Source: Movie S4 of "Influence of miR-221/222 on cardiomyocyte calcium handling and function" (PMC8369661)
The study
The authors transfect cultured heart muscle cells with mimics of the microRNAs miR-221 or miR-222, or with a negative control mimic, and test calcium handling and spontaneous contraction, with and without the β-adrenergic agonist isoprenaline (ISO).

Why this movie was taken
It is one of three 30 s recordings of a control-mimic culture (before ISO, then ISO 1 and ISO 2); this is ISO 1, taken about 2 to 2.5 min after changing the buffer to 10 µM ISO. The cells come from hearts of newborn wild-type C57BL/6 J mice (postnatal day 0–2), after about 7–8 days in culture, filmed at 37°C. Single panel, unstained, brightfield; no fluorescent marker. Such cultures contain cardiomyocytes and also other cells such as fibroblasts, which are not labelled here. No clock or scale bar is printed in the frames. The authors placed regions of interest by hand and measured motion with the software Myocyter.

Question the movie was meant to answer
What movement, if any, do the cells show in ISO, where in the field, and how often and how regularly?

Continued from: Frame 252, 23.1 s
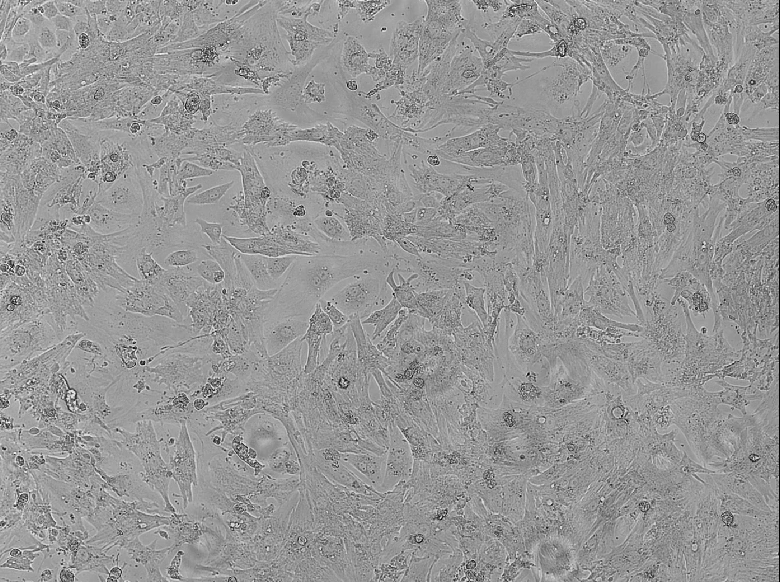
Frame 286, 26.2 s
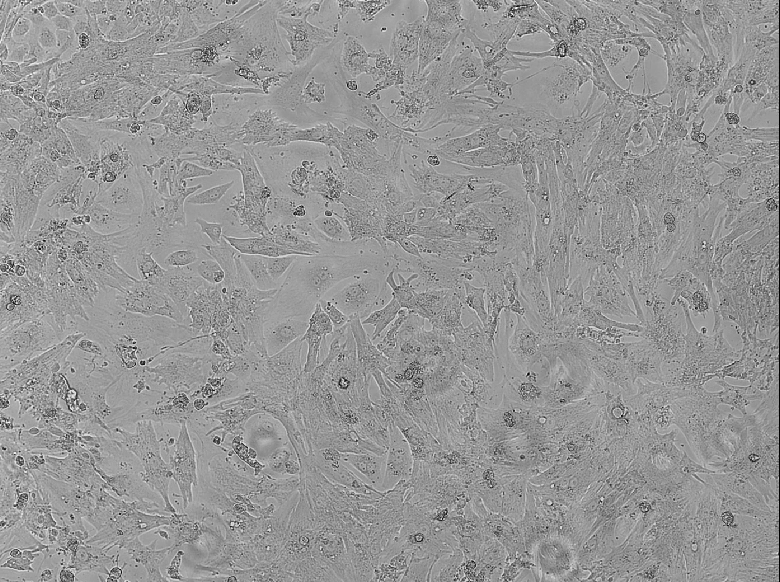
The layer is back in its fast rhythm. It contracts eleven times between about 23.4 and 26.1 s at a steady 0.28 s, or 3.6 beats per second, matching the rate of the first seconds. Patches and strands stay in step. The last few beats look weaker, but this is probably because the twitch peak drifts between frames, since every region fades together.

The far-left patch with the two-lobed body follows each beat within about 0.1 s. At this same rate near the start it skipped beats, so its link to the layer, or its recovery after each beat, seems to have improved. ISO could do this by shortening refractoriness or strengthening excitability as its signal builds, but nothing here measures either.

The layer is therefore beating quickly, regularly and with close coupling.

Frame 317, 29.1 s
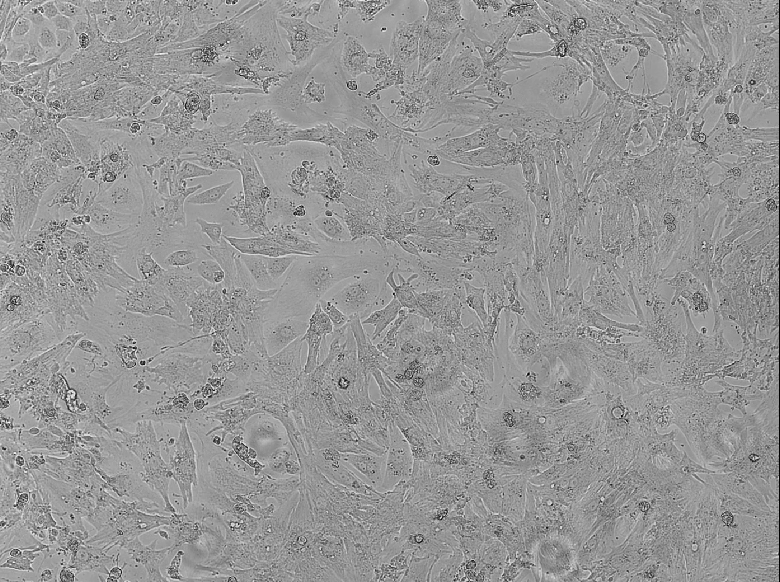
The layer continues to beat at about 3.6 per second, with eleven shared contractions from about 26.3 to 29.1 s, the last caught in mid-shortening. The strands on the right, the patches at the centre and the bodies lying on them move together. After the fading of the preceding beats, the movement returns to full size within about two beats, which again fits sampling and argues against tiring cells.

The intervals are nearly constant, so irregularity belongs mainly to the slower stretch. One fast dominant pacemaker resetting all others before they can fire would give this evenness.

The far-left patch with the two-lobed body moves with every beat. Its more open and more compact appearances at single moments are the shortened and relaxed phases of this rapid rhythm.

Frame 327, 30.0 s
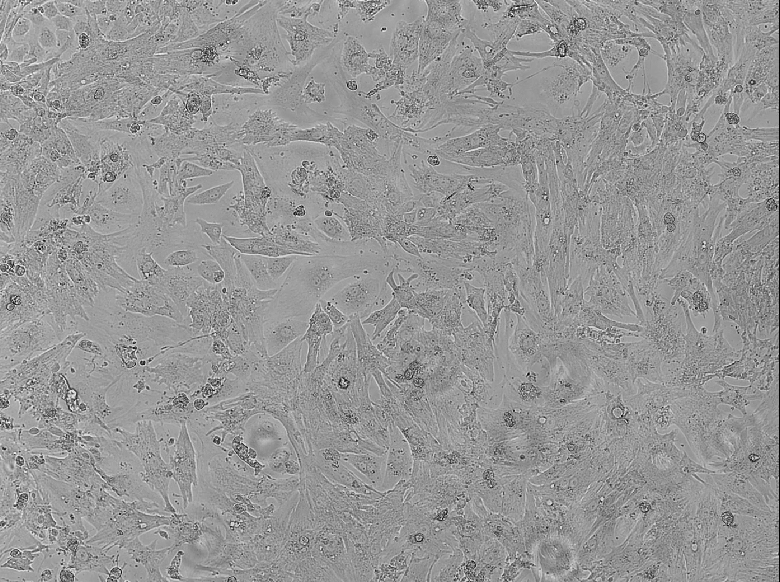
The layer ends the recording still beating fast, with contractions at about 29.4, 29.6 and 29.9 s and a return to rest by 30.0 s. The granular patches, the strands and the far-left patch with the two-lobed body all take part, while the broad thin cells stay still.

Across 30 s in ISO the layer makes 84 shared contractions, 2.8 per second on average: about 3.5 per second for the first 5 s, slowing to about 2.2 per second and less evenly until near 20 s, then rising to about 3.7 per second. The control-mimic cardiomyocytes are active, brisk and well coupled, apart from one patch that skipped beats early. Whether ISO raised the rate can only be judged against the same culture before the drug.

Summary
The culture is a mixed layer of compact granular, broad thin and spindle-shaped cells, with aligned strands on the right. From 0 to 30.0 s in ISO it beats as one network. About two-thirds of the field moves in time with the common beat: granular patches draw inward and strands shift within the same 0.1 s, while broad thin cells stay still. The movements are small, so the layer looks motionless in widely spaced frames. In beating cardiomyocytes generally, depolarisation admits calcium, the sarcoplasmic reticulum releases more, and the myofilaments shorten. SERCA and sodium-calcium exchange then lower calcium. β-Adrenergic signalling frees SERCA from phospholamban and speeds relaxation (PMC8333238).

The layer starts at about 3.5 beats per second (0 to 5 s), slows to about 2.2 with uneven intervals (about 6 to 20 s), then speeds up to about 3.7 (23 to 30 s). A patch at the far left, carrying a two-lobed body, lags and skips beats until about 9.5 s, misses the early beat at 13.3 s, and otherwise follows closely from about 10 s on.

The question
The movie answers it. There are 84 shared contractions in 30 s, a mean of 2.8 per second, across the left patches, centre and right-hand strands. Intervals are steady near 0.28 s at the beginning and end, and range from 0.28 to 0.64 s in between. In the pre-ISO recording the same field makes about 50 beats in 30 s, and each twitch lasts about 0.2 s against about 0.1 s here. Faster beating and briefer twitches fit an ISO effect in this culture, though there is no buffer-change control. About 11 frames per second is too coarse for the twitch shape, its true peak or the direction of spread.

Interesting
1. The rate falls and rises again while ISO is constant. Competing pacing sites or swings in pacemaker calcium cycling could do this; murine cultures show irregular intervals and shifting origins (PMC9541716). The ISO 2 recording follows a similar fast, slow, fast course, so something tied to recording is also possible. The rate change is clear, its cause unknown. Test: longer, high-speed recording with an electrode array and varied illumination.

2. The far-left patch skips beats at the fast rate early on, yet follows one-to-one at that rate later. Weak coupling that improves, or a slower pacemaker becoming captured, would fit. Confidence in the skipped beats is high, in the cause low. Test: voltage imaging with paced rates, then connexin 43 staining of the same patch.

3. Broad thin cells stay still between beating patches. They may be fibroblasts, and could relay the beat passively if they form gap junctions, or the beat may pass around them. Confidence that they do not shorten is high, their identity unproven. Test: α-actinin and vimentin staining after voltage imaging of the same field.

